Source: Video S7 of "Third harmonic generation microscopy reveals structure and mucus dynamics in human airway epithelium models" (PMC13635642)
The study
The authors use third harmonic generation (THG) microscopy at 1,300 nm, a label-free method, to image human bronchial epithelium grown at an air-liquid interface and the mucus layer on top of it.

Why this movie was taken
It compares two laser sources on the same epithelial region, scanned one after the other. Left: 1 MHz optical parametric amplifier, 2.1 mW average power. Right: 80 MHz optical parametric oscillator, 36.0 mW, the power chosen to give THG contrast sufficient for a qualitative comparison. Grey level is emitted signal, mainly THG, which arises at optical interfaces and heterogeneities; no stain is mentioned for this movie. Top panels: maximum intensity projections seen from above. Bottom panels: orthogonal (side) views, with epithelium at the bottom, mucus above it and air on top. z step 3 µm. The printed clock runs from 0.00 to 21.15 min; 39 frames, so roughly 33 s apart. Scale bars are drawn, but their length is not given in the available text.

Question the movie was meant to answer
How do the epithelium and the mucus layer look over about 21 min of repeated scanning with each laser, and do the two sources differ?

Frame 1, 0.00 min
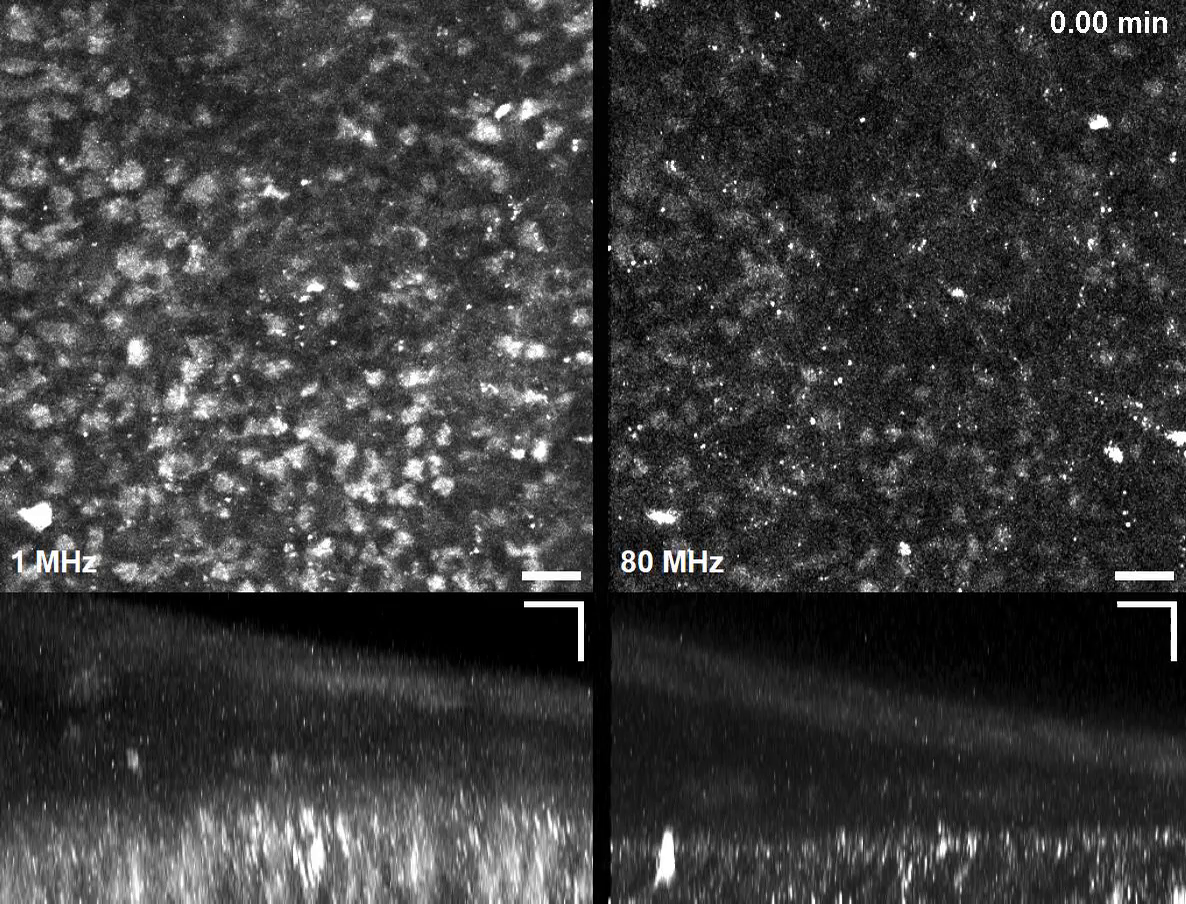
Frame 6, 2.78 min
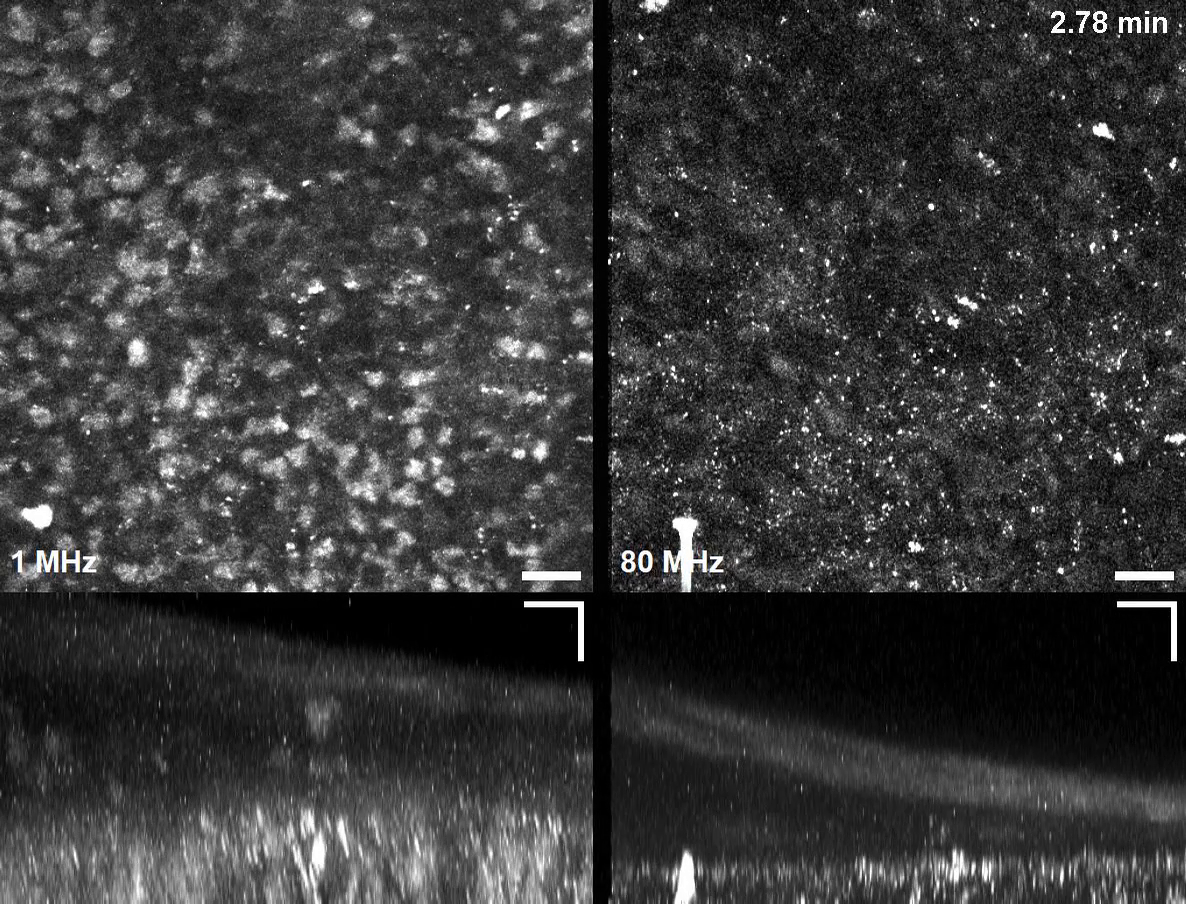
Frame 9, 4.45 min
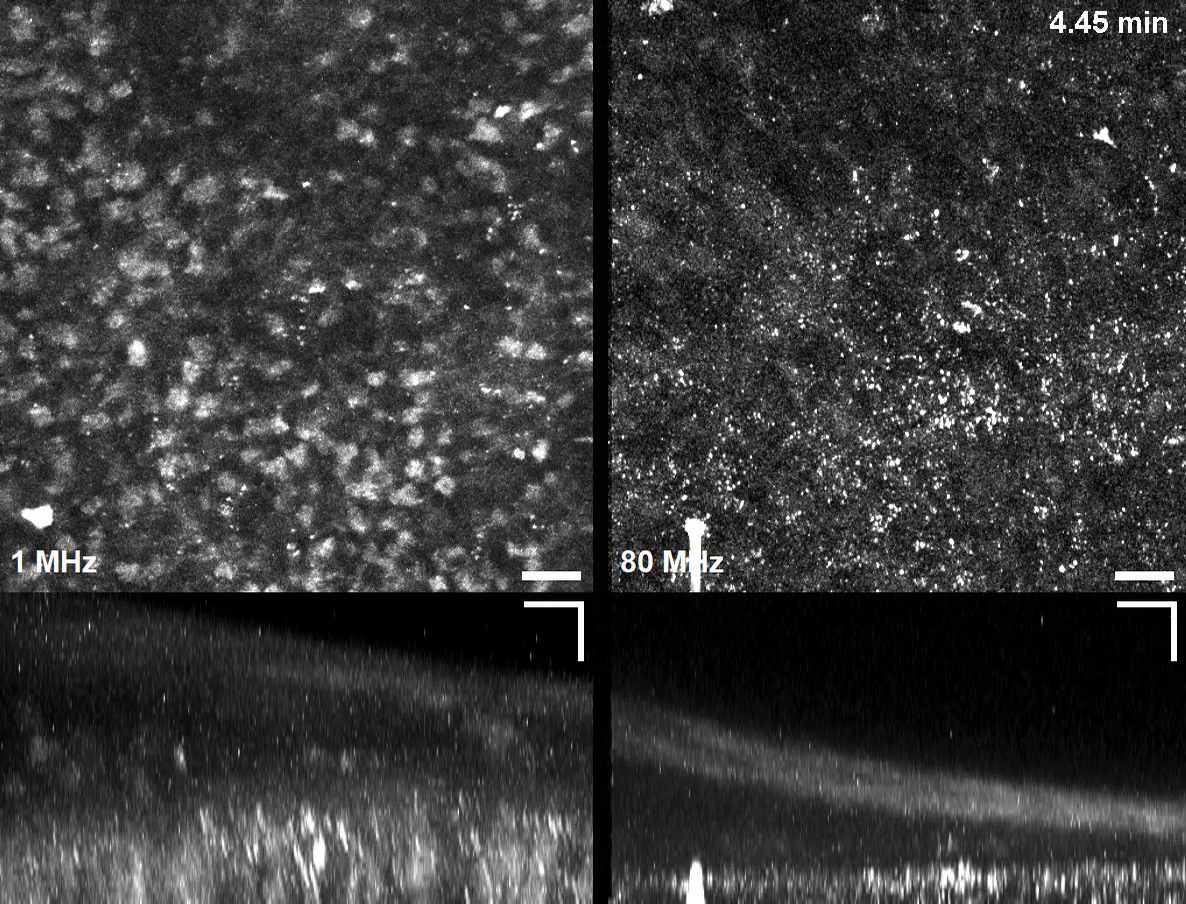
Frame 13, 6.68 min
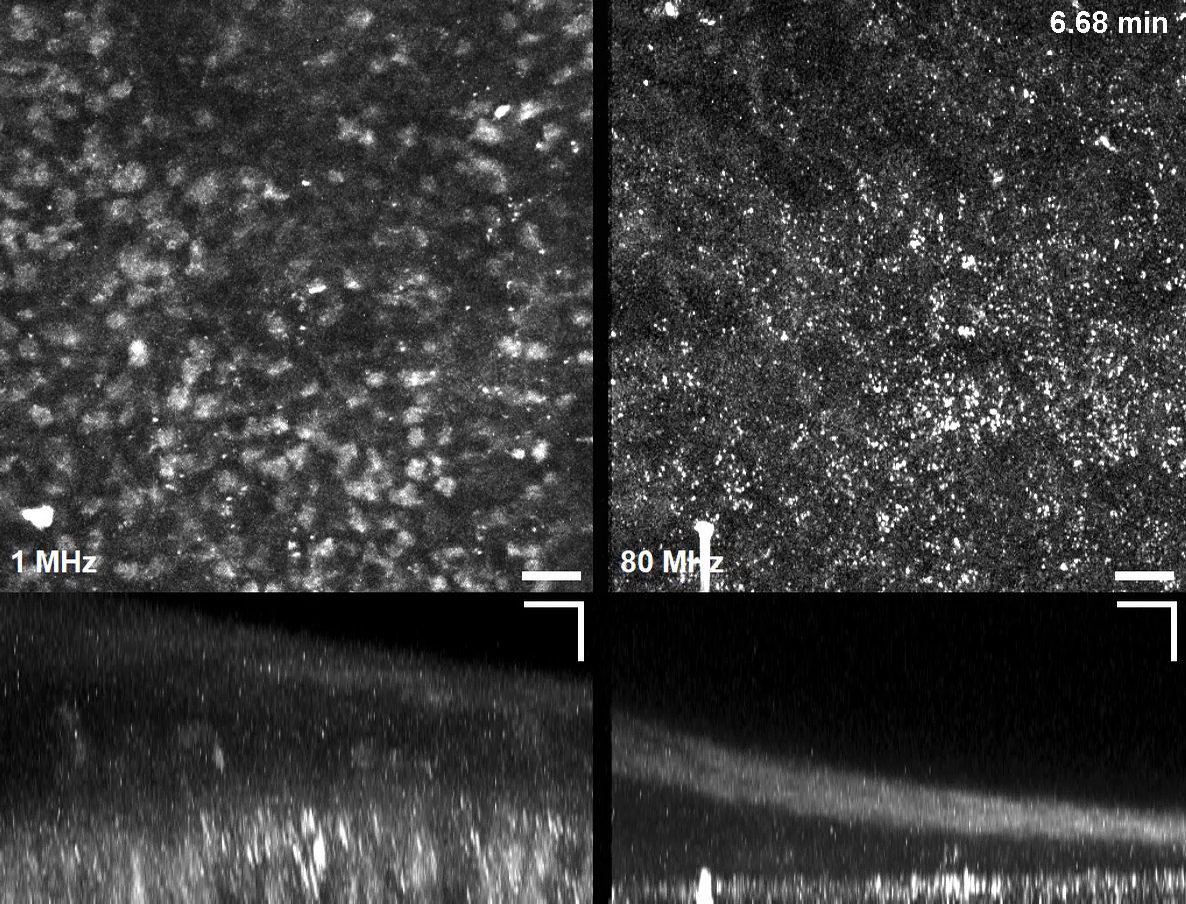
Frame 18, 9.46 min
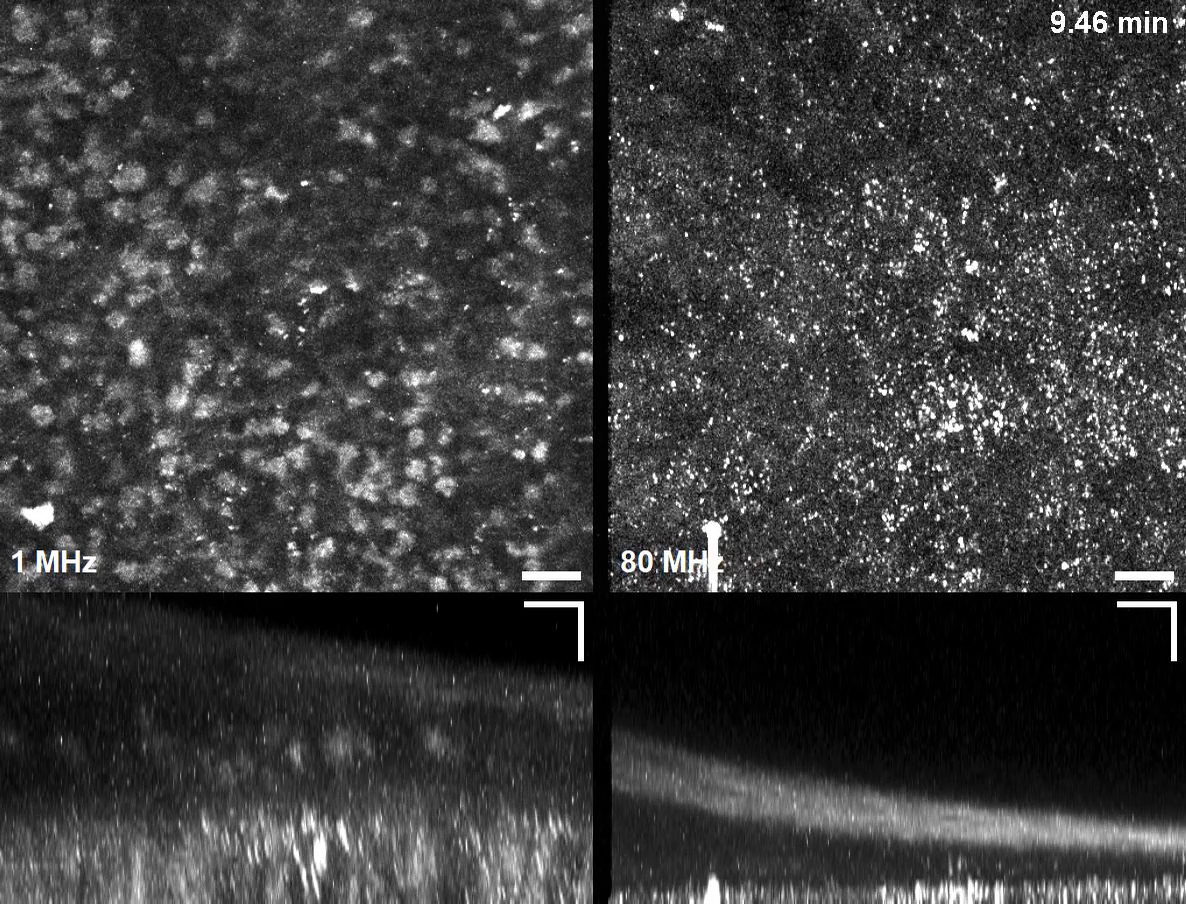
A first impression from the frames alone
The mucus changes from strongly sheared flow to raft-like flow as the lower gel speeds up and the upper gel slows. Seen: in frames 1-8 one high clump crosses much of the section at roughly three quarters to one scale-bar length per step, while clumps near the cells barely creep. By frames 18-28 the lower clumps move at up to nearly half a bar per step and the upper texture moves at a similar pace, so the two layers converge. Known: drive from cilia at the base should not by itself make the top of an unattached gel several times faster than its base. Inference: an early surface-driven or sloping-liquid flow may have given way to a gel that transmits stress through its depth. Mucin re-entanglement, or a cohesive gel carried in from the thick side, could do this. The early clump may instead have been in a separate lane.

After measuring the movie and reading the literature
Airway mucus sped up; early shear rests on one clump
In one recording of cultured human airway cells the deep mucus sped up about three- to fourfold and the upper mucus later moved with it, but the claim that the upper mucus had earlier been much faster rests on a single clump that may have been in a separate stream.

Cilia drive airway mucus from below, so the speed at each height shows whether the gel shears or slides as one raft. The first reader saw shear turn into a raft. The later state is largely right; the earlier one cannot be established here.

Tests that are missing or came out against the claim come first. The fast early flow is one clump in one movie. In frames 1-9 none of three bands 6-50 px below the air gave a speed above a shuffled-frame null. Velocity by lateral position, which would decide between a fast layer and a separate stream, needs the raw stacks. The change is not gradual as described: in frames 9-18 the 20-80 px layer already moved 11-14 px per step, like the lower gel, and later sped up.

What is seen. The clump made about 50 px (17 µm) per step in frames 1-8. Low mucus moved at 5-11 px per step in 13 of 13 early track segments and 14-35 in 12 of 12 segments of frames 18-28; shuffled frames give about one segment. Three of three fixed windows speed up, with the epithelium still. In frames 18-39 depths from 35 to 95 px move at 15-24 px per step; the top 6-35 px is faster at 20-42, so the raft is incomplete. The air surface rose about 7 µm.

What is inferred. The side view is a projection over a strip, so streams side by side are merged. Late in its path the clump was lower than a patch moving four times more slowly, which height alone cannot explain. I favour a separate stream at about 60%, but the patch may be a fragment of the clump. Re-entangling mucin, arriving gel, warming and humidity are all untested.

Corrections. A draft finding that the upper gel was slow at the end was an artefact of flattening to a fixed surface (a check against). Masking the clump left fast peaks that the mask may create.

Other movies. Video S2, the one testable, keeps a slow base; its upper bands hint at slowing with very weak correlations. Video S1 has unequal tracks at one height. Video S8 is silent on this.

Literature. The paper reports the height gradient elsewhere but no change with time for Video S7 (Figs. S6 and S7). PMC5799192 and PMC4975472 describe uneven flow and simulated transients. What remains new is one culture whose mucus accelerated and then moved nearly together.

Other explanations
1. A real early shear that ended near frame 9 (the first reader's reading in a sudden form), about 25%. For: 50 px/step early at 50-95 px depth, 11-20 in frames 9-18, and late near-uniform speed. Against: one tracer; the change coincides with that tracer leaving the view. Missing test: velocity by lateral position in the raw stacks; cannot be run here.
2. Ordinary steady height gradient, as in Fig. 3 and Video S2, about 10%. For: the top 6-35 px is still faster late. Against: little gradient below that from frame 9.
3. Gel thinning speeds it up along its path: rejected for the acceleration, 3 of 3 fixed windows speed up.
4. Drift, focus or splice: not supported.
5. Undersampling at 33 s: the paper's 1.2-2.7 µm/s would mean 40-90 µm per step, so faster material could be missed. Not excluded.
6. Warming or humidity change under the beam: not testable, no unscanned control.

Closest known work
PMC13635642 (opened): nearest; same method, height gradient in other samples, explained by a cohesive upper gel. Left as new: speed changing with time and layers later matching, in one culture.
PMC5799192 (opened, passages): swirls, linear flows and immobile areas coexist in human bronchial cultures (small swirls shown with beads on washed cultures; native mucus shown rotating over the chamber). No depth or minute-scale change.
PMC4975472 (opened, passages): simulated start-up transients and linear velocity with height. No living culture switching regime.
PMC3553101 (opened, passages): label-free cross-sectional micro-OCT, mean transport only in the passages read.
PMC7966670 (not opened, abstract start): rapid transport changes in trachea after dry air or hypertonic aerosol.

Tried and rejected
My first draft said the late upper gel was slower (5-8 px/step). That came from flattening to a fixed surface; following the rising surface gives 15-20 at the same depths, so I withdraw it. I also withdraw the claim that nothing else early moved at 50: masking the clump leaves 49-54 peaks at 50-95 px (r 0.19-0.26) and a 75 at 35-50 px that just passes. The moving mask can itself create the 49-54 peaks, so this test is inconclusive. An earlier peak at 70 px/step (z 6.2) did not repeat with the surface followed. The blob tracker missed the fast clump, so its upper counts are not used: late upper segments scatter from -11 to 51 px/step, including 50 and 51. Mid-height segments were few: 1 early (8), 5 in frames 29-39 (16-26). Unflattened correlation was dominated by static structure; the upper band keeps a fixed pattern at x 400-450. The 80-95 px band gives 20 in frames 9-18, above the 11-14 of its neighbours. Video S1 lengths come from rough colour segmentation.

